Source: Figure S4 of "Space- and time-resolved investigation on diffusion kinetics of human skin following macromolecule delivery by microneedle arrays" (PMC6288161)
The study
The authors press a Nanopatch (silicon microprojections about 250 µm long, 10,000 per cm2) coated with rhodamine-labelled dextran (70, 500 or 2000 kDa) into excised human abdominal skin, remove it after 2 min, and image the skin by multiphoton microscopy to study how the dextran moves in each layer.

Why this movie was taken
It is one of four supplementary movies of representative image stacks. It is a 3D Imaris rendering in a box with ticks and a grid. Only green is seen in the two frames available; in the paper green is skin autofluorescence (410-485 nm), the channel also used to measure the puncture hole aperture. Dextran, where shown, is magenta or red. Which dextran, and which skin preparation or depth, is not stated. Stacks were about 500 × 500 µm, 5 µm z steps, analysed at 2 min intervals for 30 min, starting about 5 min after patching. The printed clock (0 s, 1 s) seems to be a frame index, not real time; playback order is uncertain.
Question the movie was meant to answer (inferred): what does the patched skin look like, and do the puncture sites change or stay the same over the imaging period?

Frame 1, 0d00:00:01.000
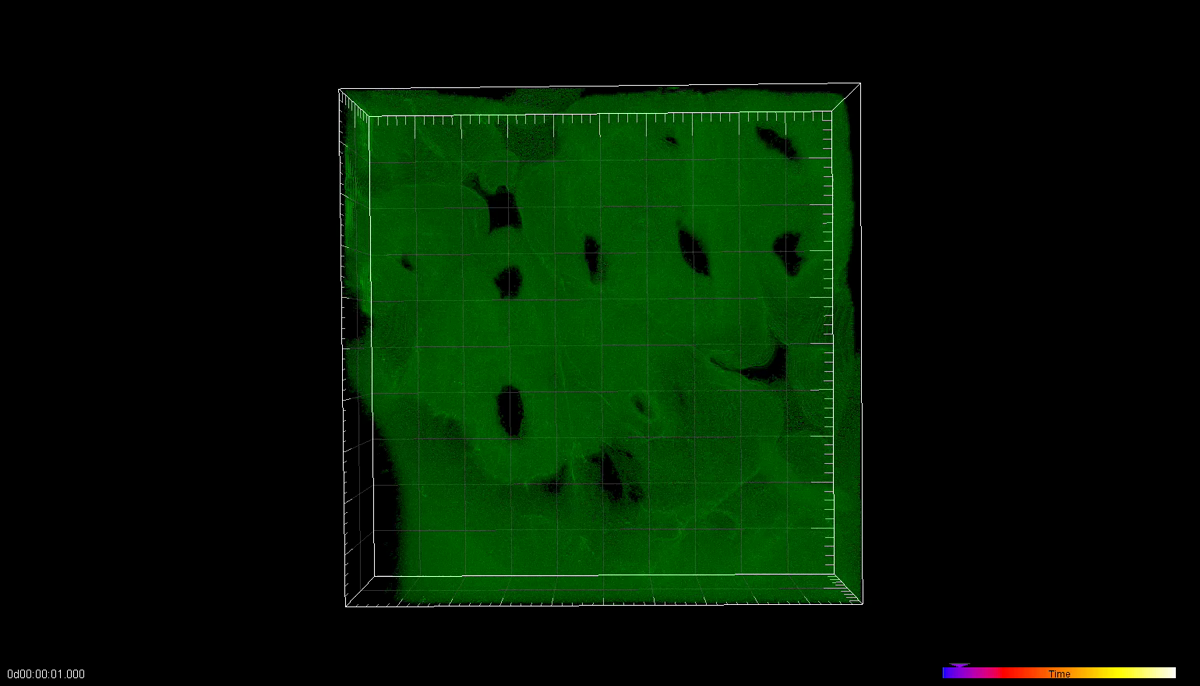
This is excised human abdominal skin shortly after a microprojection array was pressed in and withdrawn. The stratum corneum, a sheet of dead, keratin-filled corneocytes sealed by lipid, normally keeps macromolecules out. Beneath it lie the living keratinocytes of the viable epidermis, then the collagen-rich dermis. Each projection breaches the barrier and leaves dextran inside, which must then spread through the fluid between cells or fibres. The experiment asks how that spread depends on layer and dextran size, and whether the punctures stay open meanwhile. Excised skin has no blood flow, so perfusion cannot clear the dextran.

The skin is already punctured. Its autofluorescence, probably largely keratin if this is the surface, is interrupted by gaps where tissue has been parted. Several lie about 100 µm apart if the box spans 500 µm, matching the array's pitch. Most are slits or ragged ovals, suggesting that the tissue tore and partly recoiled under its own tension. A few sites are tiny, perhaps shallow or nearly closed. The curved, tapering gap and the squarish one are probably natural furrows: an oblique view of the same field in a companion movie shows raised domes with recesses between them. Smooth plates without visible nuclei favour stratum corneum, though depth is not given. The dextran channel is not displayed here, so this frame reports wound shape, not delivery; in the companion dextran movie, dextran lies in or over every open puncture.

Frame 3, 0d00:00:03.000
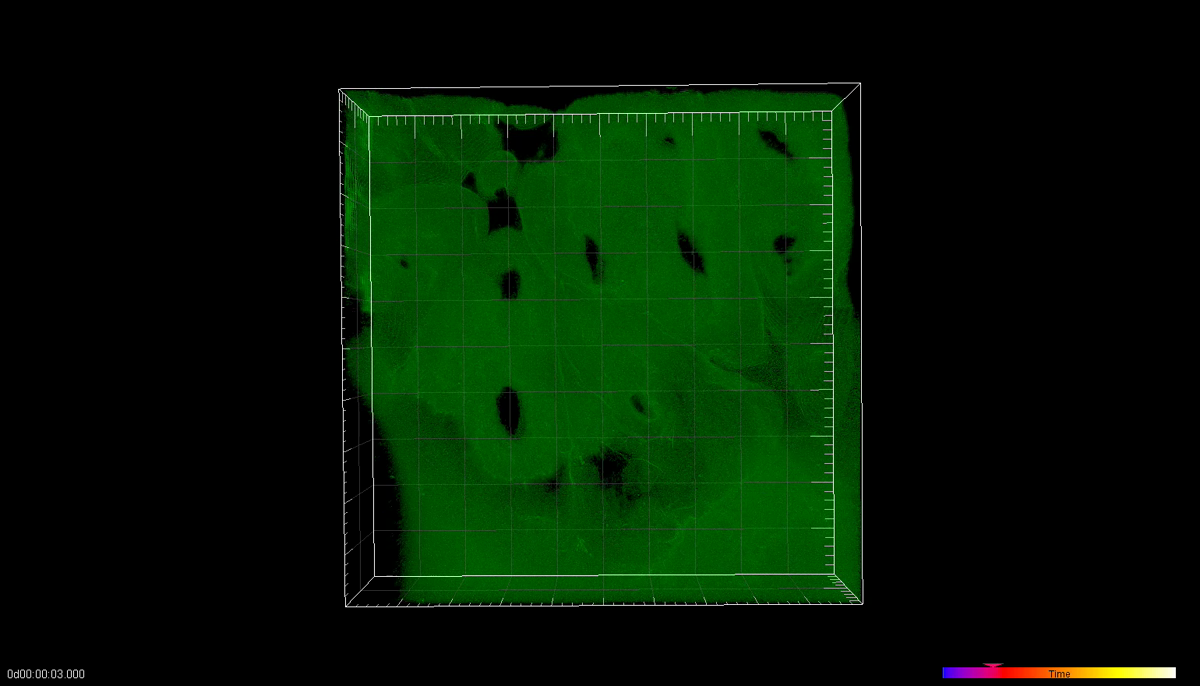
The punctured tissue is settling quickly, and every well-defined breach gets smaller. The clearest case is the ragged puncture farthest along the upper row: autofluorescent tissue encroaches on its lower half in both steps, cutting its open area by about two thirds and leaving a smaller hole and a few specks. The neighbouring slits and the one near the far corner lose roughly a quarter to two fifths of their area, mostly across their width, and the large lower slit loses about a fifth. If each clock step is one 2 min interval, about 4 min have passed, too fast for keratinocyte migration to heal a wound. Slow viscoelastic recoil, or swelling as the tissue takes up water, is more plausible.

The larger gaps behave differently. The curved, tapering furrow fills with dim, textured signal within an almost unchanged outline, whereas the dim gap at the upper edge turns black by the first step and stays so. At the cut face of the imaged volume that gap's dim signal reached right up to the outer face, so it was probably material or haze occupying the furrow rather than a floor at one depth. The tissue profile on either side is now a pair of domes with a deep notch. The imaged depth may also be shifting, which could mimic some of the narrowing, so true closure remains unproven.

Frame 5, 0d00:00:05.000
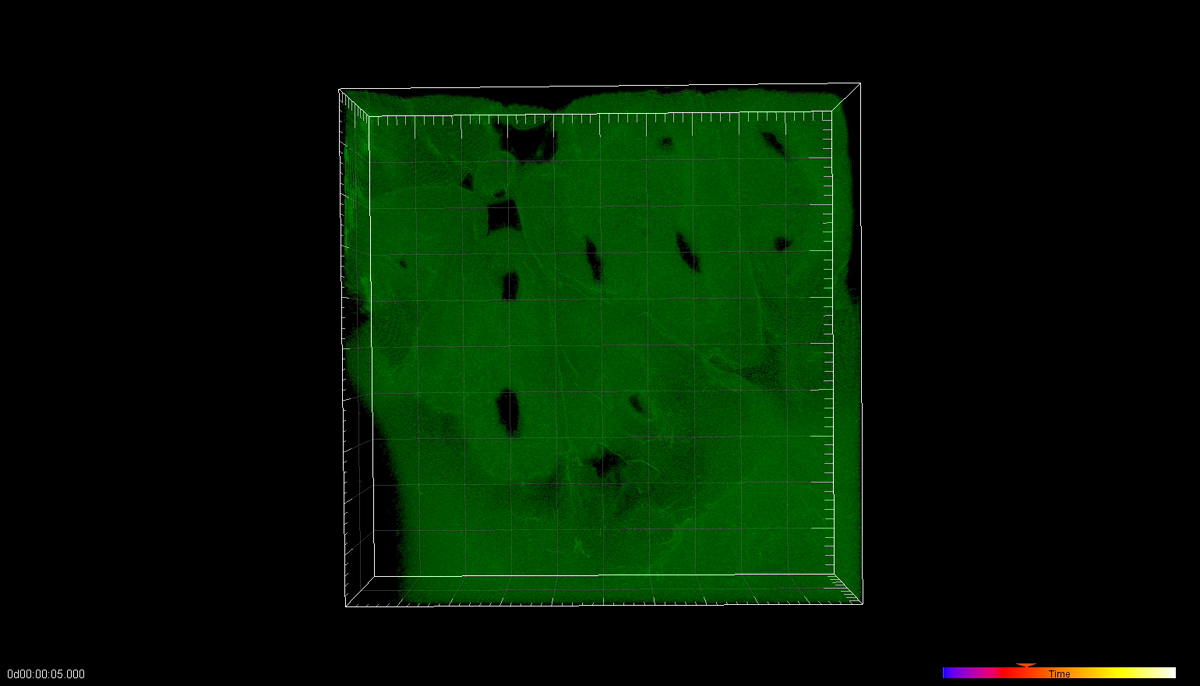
The skin keeps settling, and the punctures nearest the filling furrow shrink fastest. The ragged puncture at the end of the upper row loses its last specks and about half its remaining area, becoming a small pit, and the slit beside it loses nearly a third while keeping its tilt. The next slit along hardly changes, and the large lower slit loses about a tenth and stays open. Size alone does not explain this, because the squat hole above the lower slit was smaller than the fast-closing slit yet shrinks less. Local swelling, tilt or relaxation on that side of the field is more likely. The tiny isolated puncture on the opposite side also fades, but it had little opening left to lose.

The soft-edged hollow below the punctures also fills from its margins, to under half its dark area, and fine bright lines, perhaps corneocyte edges or microfolds, become clearer around it and across nearby intact skin. Because unpunctured areas change too, the whole surface is probably shifting in depth through swelling, relaxation or focus drift. This strengthens the earlier caution: some of the apparent closure may be axial movement.

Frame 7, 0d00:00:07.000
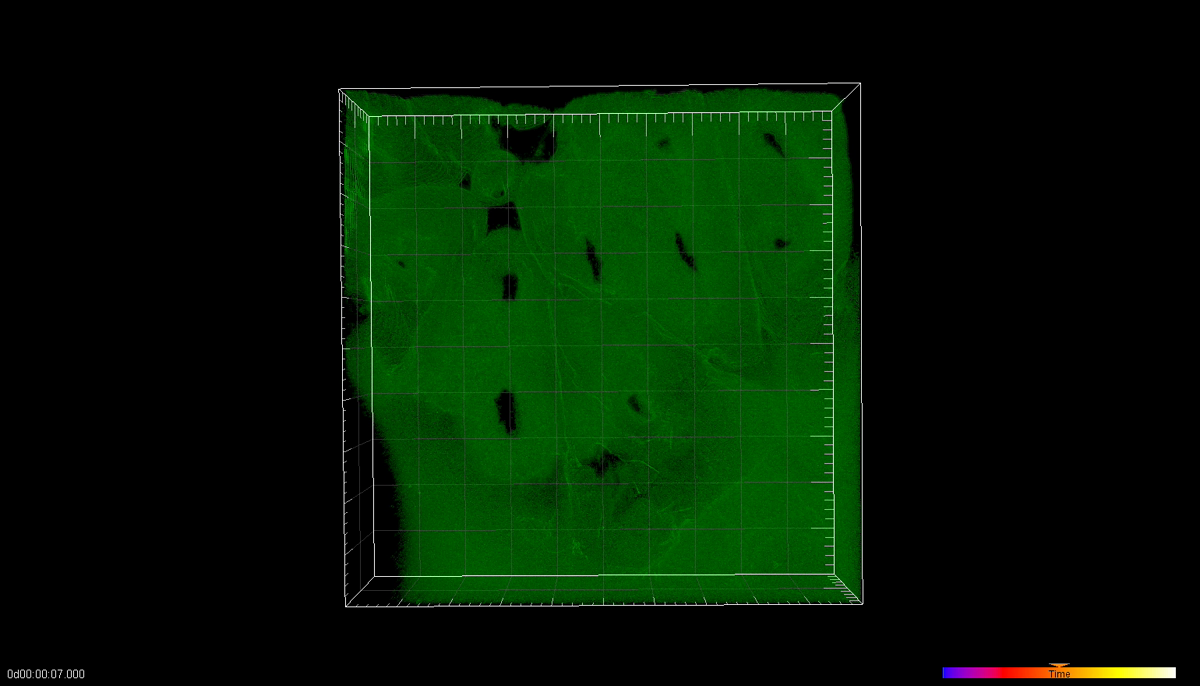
The skin's natural relief and the nearby punctures are levelling together. The curved furrow beside the punctures, already dim two steps ago, is now close to level with its surroundings, leaving a faint crease and fine lines along its rim. The notch at the nearby tissue margin also largely fills, and the skin there now reaches the outer face of the imaged volume. Over the same two steps the slit nearest the furrow loses about two fifths of its area and the ragged pit about half, while the large lower slit, farther away, loses under a fifth and stays dark.

Swelling or tilt that lifts this side of the sheet, or focus drift, would explain both. If the holes taper with depth, as cuts from tapered projections should, the same shift would sample a narrower level and mimic closure. Some lateral recoil remains possible. The squarish furrow junction on the opposite side also narrows, so the settling is not confined to the rising margin. The larger slits probably still breach the layer, though autofluorescence alone cannot show whether dextran moves through them.

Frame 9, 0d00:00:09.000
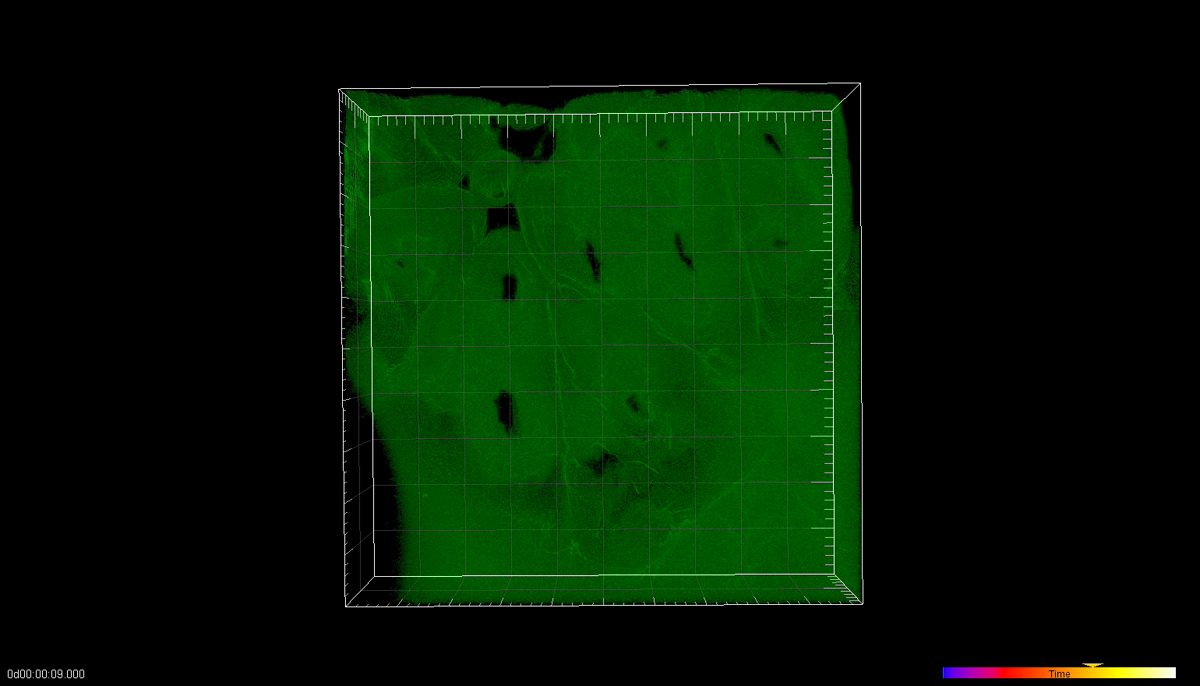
The punctures beside the levelled furrow are nearly lost, while those farther away persist. The ragged puncture at the end of the upper row, once almost as large as the lower slit, shrinks slightly as a dark pit and then turns into a faint smudge in the last step. The slit beside it loses about a third of its area and begins to grey inside, and the next slit thins less and stays dark. The small puncture above the soft-edged hollow also greys inside while roughly keeping its outline. Greying in place suggests that a floor or flap of tissue is coming into the imaged depth, rather than edges only being drawn together.

The surrounding skin supports this. Fine lines, probably microfolds or corneocyte edges, grow longer and clearer across unpunctured areas, yet neither they nor the neighbouring slits visibly shift toward the fading pit, as strong local contraction would require. Swelling, flattening or focus drift fits better. The large lower slit stays dark, so the widest breach probably remains open.

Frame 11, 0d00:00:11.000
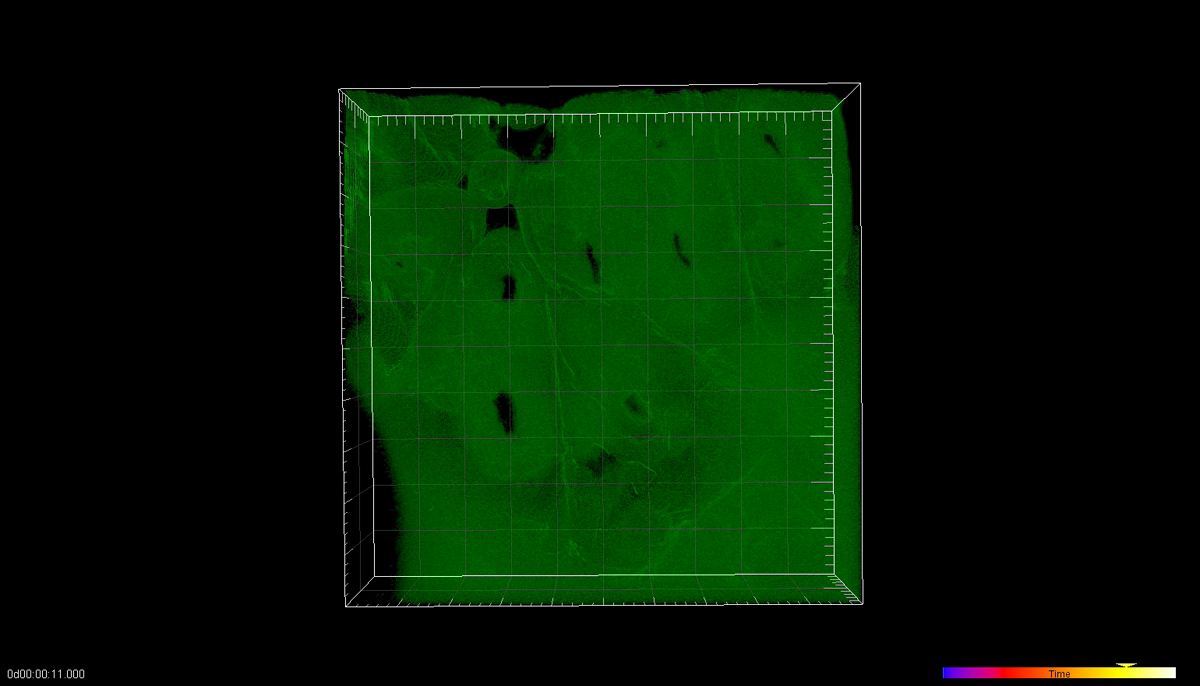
The skin is still settling at a similar pace, and the breaches keep separating by position. The ragged puncture at the end of the upper row holds as a small smudge, then almost merges with its surroundings in the last step. The slit nearer it thins strongly and its interior greys, while the farther one thins but stays mostly dark, as does the large lower slit.

The small puncture above the hollow is informative in another way: its core greys while the curved lines that have rimmed it all along stay in place. These may be stacked corneocyte layers or folds bent into a dimple by the projection and cut obliquely by the imaged volume, though radial strain could also wrinkle the surface. A rim that stays put while the core fills favours a floor entering the imaged depth over a hole being pulled shut.

The hollow's dark core also lightens, and the dim, textured zone around it contracts slightly. Punctured and unpunctured depressions are therefore filling together, which fits a sheet shifting in depth better than active closure.

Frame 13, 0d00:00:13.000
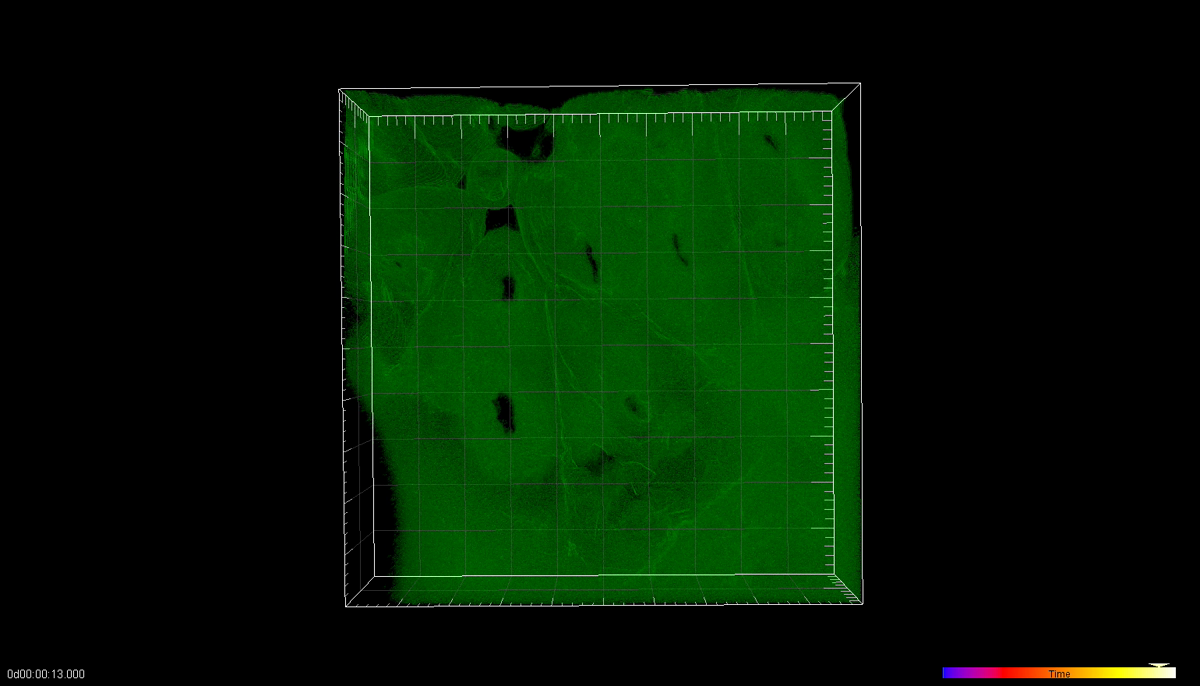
The skin is still creeping, but the widest puncture has nearly stabilised. The ragged puncture at the end of the upper row is now almost indistinguishable from the surrounding skin. Its nearer neighbour is a grey sliver, the farther slit hardly changes, and the short slit near the far corner fades. The large lower slit is the least altered of the breaches, so it will probably outlast the recording, which is near its end. The squarish gap in the same column narrows only slightly, but it lies where folds meet between raised plates and is probably a natural furrow, not a puncture.

The small puncture above the hollow greys further within its curved lines, again without nearby folds converging on it. Around the hollow, the dim, grainy zone stops contracting and perhaps widens slightly, although the dark core keeps lightening. Uniform swelling or bleaching would not readily produce this mixed pattern; uneven bowing or tilt of the sheet through the imaged volume could. The fading sites therefore cannot be counted as sealed.

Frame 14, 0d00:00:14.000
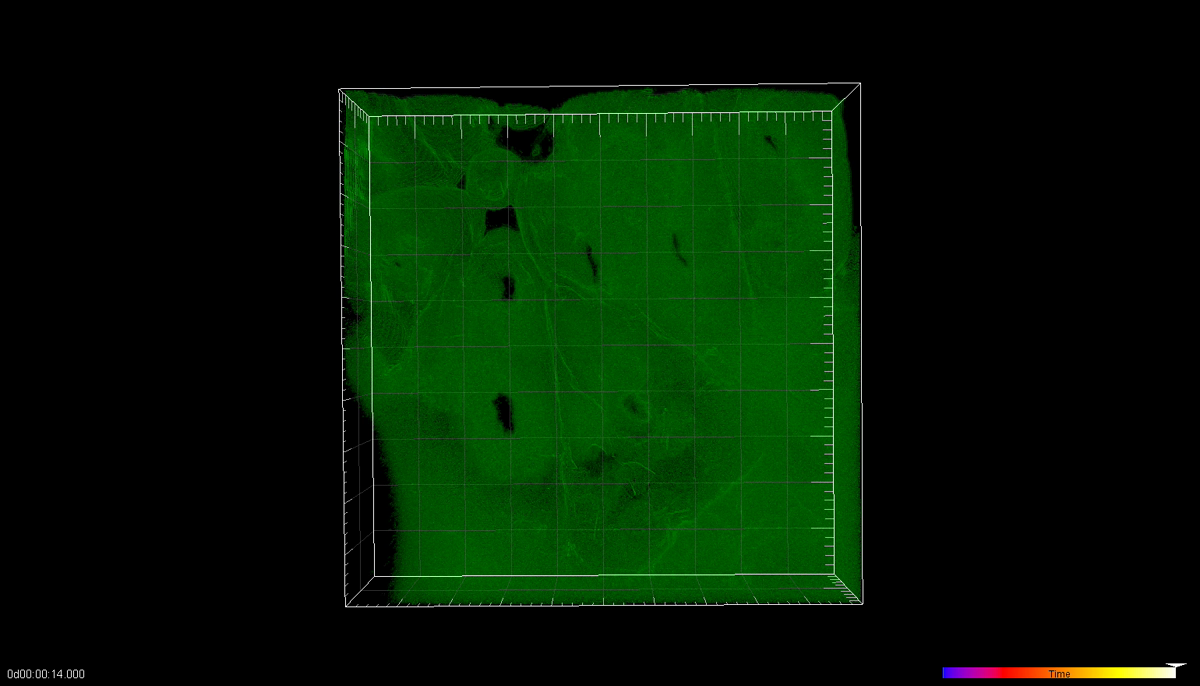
The skin has almost stopped changing over this last step, and the breach pattern ends as a mix of persistent and nearly lost sites. The large lower slit and the shorter hole above it keep essentially the same outlines and dark interiors, as does the squarish furrow junction in the same column. The two narrow slits in the upper row keep their tilt but continue to grey, the one nearer the lost ragged puncture being only a faint sliver. The small puncture above the hollow remains a grey dimple, and the hollow's dark core also lightens slightly.

Fine lines across the intact skin barely move, which fits residual settling or focus drift through folded corneocyte layers, with no sign of tissue being drawn into the wounds.

If each step is 2 min, the widest breach has stayed open for about 26 min since the first frame. That is far short of living repair: micropores in human volunteers took about 44 to 67 h to close under occlusion [PMC7609754]. The lower slit probably remains a gap in the barrier. Transport through it cannot be judged here because the dextran channel is not displayed.

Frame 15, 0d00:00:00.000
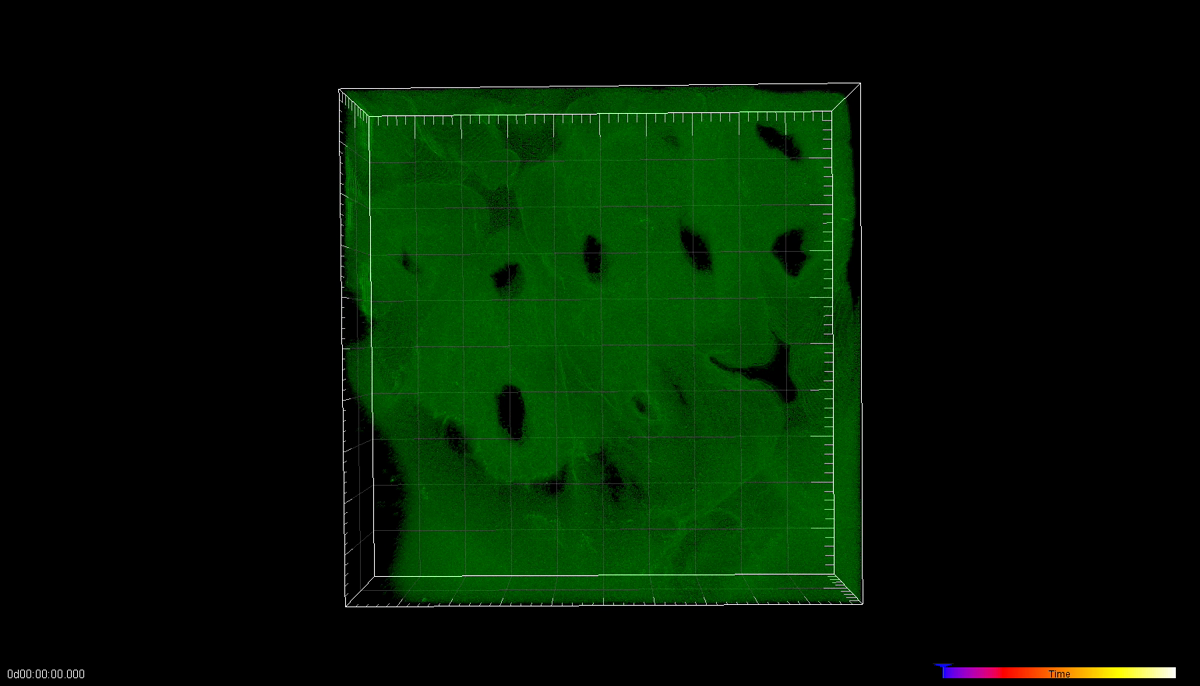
The skin has not reopened its wounds: the clock returns to zero, so the recording is restarting and this pair compares its beginning with its end. At the start the punctures along the upper row are wide holes. By the end the two slits are thin and greyed, keeping roughly their tilt, and the ragged one, initially almost as large as the lower slit, is gone. The lower slit falls from about 55 by 27 µm to 39 by 15 µm, if the box spans 500 µm, but stays open. Loss is thus greatest beside the branched furrow, which itself disappears, and least on the far side of the field.

On that far side, the squarish furrow junction and its neighbour at the upper edge begin filled with dim signal and end black. The dim signal at the upper edge reaches the outer face of the imaged volume, so it is probably material or haze in the furrow, not only a shifting floor. The levelled furrow, and a margin beside it that has risen to the outer face, point to uneven swelling or tilt there. Some recoil probably contributes, but true resealing remains unproven.

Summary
The stratum corneum, a sheet of dead, keratin-rich corneocytes, normally blocks macromolecules. Microprojections breach it, leaving holes whose later shape depends on tissue tension, recoil and hydration. Excised skin has no blood flow, and re-epithelialisation is too slow to matter here.

At clock 0 s the autofluorescent tissue, probably stratum corneum, has wide punctures about 100 µm apart between natural furrows. Shrinkage is fastest early: by 3 s the ragged puncture at the end of the upper row has lost about three quarters of its area. By 5 s it is a small pit and the branched furrow beside it has filled with dim signal. By 9 s the pit is a smudge, and by 13 s it is nearly gone. The slit next to it has greyed by then, the next one is thin but keeps its tilt, and the large lower slit is smaller but open. On the opposite side, dim signal leaves the squarish furrow junction between 0 and 1 s and the gap at the upper margin between 1 and 2 s; both then narrow slowly. If each step is 2 min, this spans about 28 min. Recoil, swelling and tilt or focus drift probably all contribute.

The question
The movie answers this partly. Patched skin shows spaced slits and ragged holes in otherwise continuous autofluorescent tissue, alongside natural furrows. The punctures do not stay the same. If the box spans 500 µm, the lower slit falls from about 55 by 27 µm to 39 by 15 µm, losing roughly 60% of its area, while the ragged puncture, initially almost as large, disappears. So apparent aperture falls, by an amount that differs between sites.

True closure is not shown. The furrow near the lost punctures levels and the margin beside it rises to the outer face of the imaged volume, so depth is probably shifting there. In excised pig skin, microneedle channels shrank only slightly and were partly detectable after 24 h [PMC7075281]. Skin layer and real time are unconfirmed. The dextran channel is not displayed here; in the companion dextran movie of the same field, dextran lies in or over every open puncture but is absent from the soft-edged hollow, which the array may not have reached.

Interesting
1. Punctures shrink most beside the furrow that fills, and least on the far side; initial size does not predict the loss. This could mean uneven swelling or relaxation that tilts the sheet. I am confident of the pattern but not the cause. Tracking the surface height in each z stack, with fiducial beads and an unpatched control, would separate swelling from drift.

2. The slits narrow more than they shorten: width falls by about half to three quarters and length by about a fifth to a third, with roughly constant tilt, whereas the ragged hole vanishes. Directional skin tension could hold slits in line, or tapered holes could be sampled deeper. Confidence is good for the shape change and low for the mechanism. Patching skin marked for tension lines, stretched or relaxed, and measuring apertures at fixed depth below the surface would test this.

3. Long fine lines, some running from near the squarish gap across unpunctured skin, become prominent by 9 s and persist at 13 s. Across the field they drift together by about 2 to 7 µm between 5 and 14 s, without converging on the fading punctures, which argues against strong contraction toward them. They may be microfolds, corneocyte-cluster edges or strain lines. The appearance is clear, the identity uncertain. Membrane or lipid staining and strain mapping in patched and unpatched skin would help.

